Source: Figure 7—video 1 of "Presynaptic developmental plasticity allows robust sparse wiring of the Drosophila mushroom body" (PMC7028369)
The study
The authors change the numbers of olfactory projection neurons or of their partners, the Kenyon cells, during fly development, then examine the adult wiring and Kenyon cell odor responses. One method is feeding newly hatched larvae hydroxyurea, which kills dividing Kenyon cell neuroblasts.

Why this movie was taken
It is a control recording from a sham-treated animal (same feeding, no hydroxyurea). OK107-Gal4 drives the calcium sensor GCaMP6s (grey, brighter when calcium rises) in all Kenyon cells. The cell bodies, at the dorsal posterior brain surface, were filmed in a living adult (2–7 days old) by two-photon microscopy, in one plane of one hemisphere, at 5 Hz, with motion correction. The printed clock runs 0–319 s. Mineral oil (mechanosensory control) comes first, then four odors (ethyl acetate, isobutyl acetate, benzaldehyde, methylcyclohexanol), each given twice according to the methods, in 2 s pulses 30–60 s apart. The odor order and pulse times for this sample are not given. No scale is given.

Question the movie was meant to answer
Does calcium in Kenyon cell bodies change over the stimulus series, in which cells, and when?

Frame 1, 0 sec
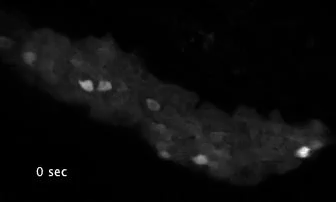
The Kenyon cells here are at rest or nearly so: most cell bodies in this packed band are uniformly dim, as expected of neurons that fire rarely, with low calcium and so little GCaMP6s fluorescence. Each soma sends a neurite into the calyx, out of view, where a few claw-like dendrites each grip a projection neuron bouton carrying signals from one type of olfactory glomerulus. In other work, a Kenyon cell spikes only when several claws are driven together, and the inhibitory APL neuron restrains the whole population, so each odor recruits a small, scattered subset of cells. Somatic calcium reports that recruitment indirectly, rising with spiking and depolarization and outlasting them by seconds with this slow sensor.

The experiment asks which cells answer an air-puff control and then four odors, in an animal with its normal set of Kenyon cell neuroblasts.

A handful of somata already stand out, including two neighbors within the band and one very bright cell near its far end. They may be spontaneously active, hold high resting calcium, express more sensor or be unhealthy; one frame cannot separate these. One moderately bright soma has a dimmer center, probably its nucleus, from which GCaMP is largely excluded. Cells that stay bright regardless of stimulus would not be odor responders.

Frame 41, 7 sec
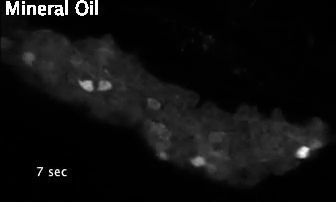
The Kenyon cells stay almost silent as the mineral oil control begins. The label comes on at about 5 s, and until nearly 7 s no soma leaves the dim background. Mineral oil is the odor solvent, so this pulse delivers moving air with little or no odorant. Probably few projection neuron inputs are driven together, with APL inhibition possibly helping to keep most Kenyon cells below threshold.

The exception is a packed group at the lower edge of the band's narrow middle, which starts to brighten just as the clock reads 7 s. A nearby small bright soma flickers at the same time, so slight tissue movement could contribute. Equally, this could be the first moment of a calcium response, since GCaMP6s rises slowly and the pulse time within the label is unknown. A signal that keeps climbing and then decays would favor calcium.

The somata that were bright before the pulse, including the neighboring pair and the cell at the far end, remain bright throughout, so the stimulus did not cause their signal.

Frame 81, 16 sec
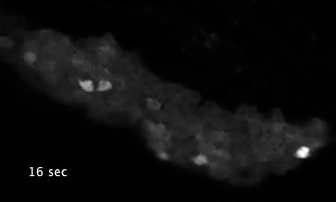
A few Kenyon cells give a weak calcium response around the mineral oil pulse, while most of the population stays silent. At 8 s, about 3 s after the label appeared, the packed group at the lower edge of the narrow middle is more than half brighter than before. It falls most of the way back by 16 s, as GCaMP6s should after a brief burst of spikes or a depolarization. A separate soma near the far end climbs by about a third over 8-10 s and falls only slightly.

Two distant groups rising at nearly the same moment suggest a shared input. Moving air is the obvious candidate, since the pulse carries little odorant, but a chance spontaneous event remains possible after one pulse. The adjacent cells may share inputs or have a low threshold, though nothing here shows which.

Some focus change occurs as well: the small edge soma flickers and dims around 13-14 s, and the soma with the dim nucleus fades slowly. That movement is less abrupt than the group's rise and does not follow its time course.

The bright pair and far-end cell stay bright, consistent with stimulus-independent signal.

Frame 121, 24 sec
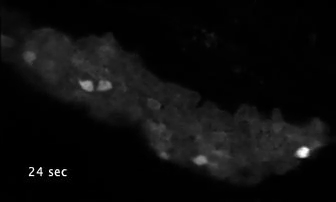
The Kenyon cells stay at baseline between stimuli, with no label on and no soma rising and decaying as a spiking cell should. This quiet stretch gives a reference for judging the odor pulses, and it fits the low spontaneous firing of Kenyon cells measured in other work.

The small soma at the lower edge fades at 17–19 s, returns by 21–22 s and is a little dimmer again at 24 s. A cell just beside the neighboring bright soma does roughly the reverse, showing most clearly while the edge soma is faint. With no stimulus on, this repeated, opposed flicker strengthens the earlier reading that the tissue shifts slightly through the focal plane, perhaps as the living fly's brain moves. A real odor response in these edge cells will have to exceed it.

The bright pair and the far-end cell hold steady, so their signal looks sustained rather than a series of separate calcium transients.

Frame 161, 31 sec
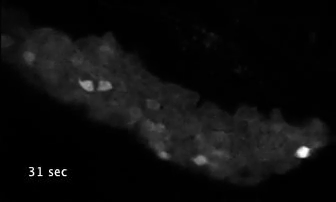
The Kenyon cells are still between stimuli, with no label shown, and none gives a clear calcium transient. The main change comes late: a soma at the lower edge of the narrow middle, barely visible as a blur from about 26-28 s, is distinct by 31 s, with a rim slightly brighter than its center, as expected if GCaMP fills the cytoplasm around a nucleus. The neighboring edge group and small edge soma also brighten.

A spontaneous calcium rise could do this, but the outlines of other somata also change between 30 and 31 s, including two in the broad part beyond the bright pair. Such a scattered change in which cells are sharp, without a stimulus, fits another small shift in focal plane better than coordinated firing. The new soma's next few seconds will help: a spike-driven signal should decay, whereas a cell moved into focus may stay.

The bright pair and far-end cell remain steady.

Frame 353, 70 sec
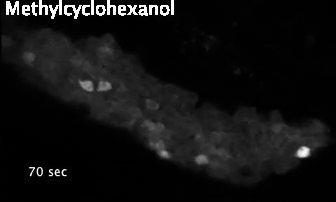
The packed Kenyon cells at the lower edge of the narrow middle now respond clearly to the mineral oil pulse. The second label appears at 37 s, and by 40 s, again about 3 s later, the group has roughly doubled in brightness. It then fades steadily, losing about three quarters of the rise by 70 s. The soma near the far end rises at the same moment by about 40%. The same two sites at the same delay, two pulses in a row, point to a stimulus-locked calcium rise more than to focus or chance.

Air flow is the likely shared stimulus, though trace odorant in the line cannot be excluded. Adjacent cells may be siblings from one neuroblast sharing inputs, or cells of a low-threshold type; nothing here identifies their lineage. The long decay probably combines prolonged somatic calcium with the slow sensor. In other work Kenyon cell somata had more stimulus-outlasting responses than their dendrites [PMC5960692].

Methylcyclohexanol is labeled at 70 s, with no new soma clearly lit yet. The patch has not fully settled, so the baseline is imperfect.

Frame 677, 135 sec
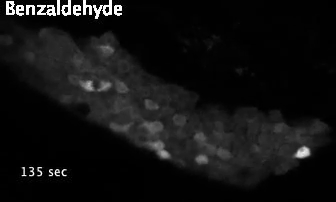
The same small set of Kenyon cells responds to both methylcyclohexanol pulses, while most somata in this plane stay quiet. The patch at the lower edge of the narrow middle brightens by about half at 72 s and again at 103 s, each time some 3 s after the label appears. It loses about three quarters of each rise before the next pulse. The soma near the far end rises weakly both times. No clear new group joins them, and the pattern of brightening nearly matches that of the second mineral oil pulse, at similar size. In this plane methylcyclohexanol therefore adds little that can be told apart from moving air. These cells may be sensing airflow, be broadly tuned or have low thresholds.

A soma beside the bright pair emerges gradually from about 112 s, out of step with any pulse, and stays visible. The pair's inner edges recede around a dark gap, the far-end cell shows a dimmer center, probably its nucleus, and a soma in the broad part fades. Slow focal drift explains these changes better than recruitment, and it makes the baseline for benzaldehyde, labeled at 135 s, less certain. No clear benzaldehyde response is visible yet.

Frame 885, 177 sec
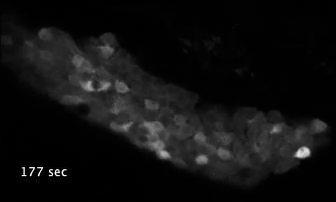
Benzaldehyde recruits a scattered subset of Kenyon cells beyond the air-sensitive patch, the pattern expected when a cell needs several active claws and APL holds the rest back. At 136 s, about 3 s after the label appears, somata on both sides of the bright pair in the broad part brighten, as do cells at the far tip and the soma near it. The patch rises too, but no more than it did with mineral oil or methylcyclohexanol. All fade partly, and the second pulse raises the same set again at 167-168 s. The somata in the broad part and at the far tip barely changed with the earlier stimuli, so they are the better candidates for an odor-driven response.

Focus adds some change: the pair briefly fills out at 136-142 s, and from about 145 s its two bright parts join around a dark center. The second response does not depend on that, because the pair keeps nearly the same outline from 163 to 177 s while the scattered cells brighten. Some signal remains at 177 s, as slow GCaMP6s and prolonged somatic calcium would allow. Most somata stay dim.

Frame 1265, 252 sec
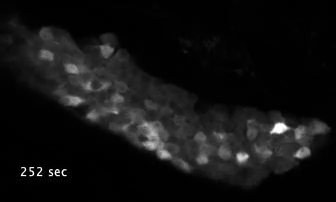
Isobutyl acetate drives by far the strongest Kenyon cell response so far, and does so twice. At 199 s, about 3 s after the first label appears, the lower-edge patch more than doubles, and separate somata light up in the broad part, along the lower edge and between the narrow middle and the far end. The soma near the far end, only weakly active before, jumps more than threefold to the display limit. Clearly brightened cells cover roughly a seventh of the band, against about 2% with benzaldehyde, yet many cells, especially along the upper middle, stay dim. This odor probably drives enough glomerular channels together to bring more Kenyon cells to threshold, with APL still limiting the number.

The patch loses about two thirds of its rise by 228 s, and other cells fade partly. At 231-232 s the second pulse raises almost exactly the same cells, so this is a reproducible ensemble rather than chance firing. The soma near the far end barely recovers between pulses, so its calcium probably stays elevated.

The bright pair does not rise at either pulse, which argues against refocusing. The soma beside it fades slowly from about 200 s and the far-end cell also dims, so drift continues underneath.

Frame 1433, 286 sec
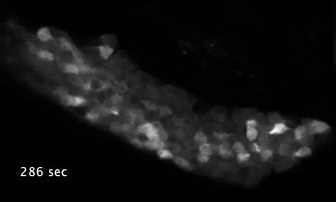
Ethyl acetate excites a broad scatter of Kenyon cells that only partly overlaps the isobutyl acetate set. At 263-264 s, about 3 s after the label appears, two adjoining somata between the narrow middle and the bright soma near the far end more than double. A soma below them does the same after showing almost no isobutyl acetate response. Somata between these and the narrow middle, cells at the far tip and several in the broad part rise too, as does the unselective lower-edge patch. One soma that isobutyl acetate drove strongly, low in the band just beside the new responder, does not rise. Different odors drive different glomeruli, so a different mix of claws probably reaches threshold.

The lower of the adjoining pair loses about a third of its rise before 290 s and the patch more than half, as a GCaMP6s transient should. The far-tip cells and a soma in the broad part hold their new level, so prolonged calcium or a change of optical section could explain those.

Some drift is real: the far-end cell has been dimming for over a minute, and a thin process or cell edge sharpens near the adjoining pair. But abrupt rises in many places just after the label fit odor drive better than drift.

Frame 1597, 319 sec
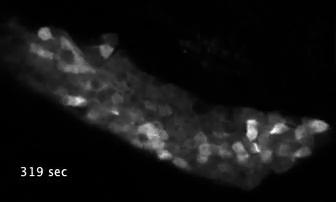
Ethyl acetate excites almost exactly the same scattered Kenyon cells again, which confirms them as responders. At 295-296 s, about 3 s after the second label appears, the two adjoining somata jump well above their 291 s level, the lower one to the display limit. The soma below them nearly doubles, as does one beside the patch in the narrow middle, and the patch and far-tip cells rise too. The narrow-middle soma and the patch fade over the next 10-20 s, as spike-driven GCaMP6s signal should. The adjoining pair decays more slowly and is still above its 291 s level at 319 s, and the far-tip cells continue to creep upward.

Cells outlining a dark profile in the broad part also step up just after the label, as they did at the first ethyl acetate pulse. They are therefore probably odor-responding cells, although focus may have helped bring their outline into view.

Across the series, benzaldehyde, isobutyl acetate and ethyl acetate each drive a set of cells that repeats closely on the second pulse and matches the other odors' sets less well. These minorities overlap, most Kenyon cells stay dim, and the patch remains unselective.

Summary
Kenyon cells fire when enough claw inputs sum, while APL inhibition, known from other work, keeps responders few [PMC7541083]. In this sham-treated fly, all ten pulses are followed by a calcium rise about 3 s after the label appears. Mineral oil (8 and 40 s) and methylcyclohexanol (72 and 103 s) mainly raise one lower-edge patch and one soma near the far end. Benzaldehyde (136 and 167 s) adds somata in the broad part and at the far tip. Isobutyl acetate (199 and 231 s) drives a much stronger, wider set. Ethyl acetate (263 and 295 s) drives a set about as wide but different, including two adjoining somata between the narrow middle and the far end. The patch loses roughly 55-95% of each later rise before the next pulse, but some somata stay high. Slow focal drift also changes the sampled cells: by about 145 s the early bright pair joins around a dark center, and the far-end cell dims to about a third by the end.

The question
Largely answered for this plane. Calcium rises in Kenyon cell bodies at each pulse, abruptly and in the same places when a stimulus repeats. For benzaldehyde, isobutyl acetate and ethyl acetate the two response patterns match closely (correlation 0.88-0.94), while patterns for different odors agree less (0.42-0.61), even for pulses next to each other in time. That supports odor-dependent, partly overlapping ensembles, and drift alone would not produce it. Single cells agree: one soma rises strongly with isobutyl acetate but not ethyl acetate, and its neighbor does the reverse. Strong rises cover about a seventh of the band for these two esters and about 2% or less for the other stimuli, so most cells stay dim. Methylcyclohexanol is hardly separable from mineral oil here. Limits remain: odors came in fixed order, signals carry over, the display saturates, and the sampled plane drifts. One control animal cannot show what hydroxyurea changes.

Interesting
1. The soma near the far end answers every mineral oil, methylcyclohexanol and benzaldehyde pulse weakly, then jumps to the display limit with isobutyl acetate, and its level before each pulse climbs until ethyl acetate. Calcium may accumulate, excitability may rise, or the cell may move into focus. Prolonged signals are common in Kenyon cell somata [PMC5960692]. Pulse locking is secure; the climb's cause is not. Shuffled odor order, longer intervals and a calcium-insensitive second fluorophore would test this.

2. The lower-edge patch responds to all ten pulses, including air alone. These neighbors may be sibling cells sharing inputs, cells sensitive to airflow, or a low-threshold type; in other work one or two synaptic events can bring α'β' Kenyon cells to threshold, while αβ core cells need several [PMC5947940]. The shared response is secure; the explanation is a guess. Clonal or subtype labels, plus pulses without airflow change, would separate these.

3. Bright cells outline a dark profile in the broad part by 319 s. At least one of them steps up with both ethyl acetate pulses, so the outline is probably responding Kenyon cells. The dark body may be an unlabeled cell, glia or a large nucleus; confidence is low. A z-stack with nuclear and glial markers would identify it.

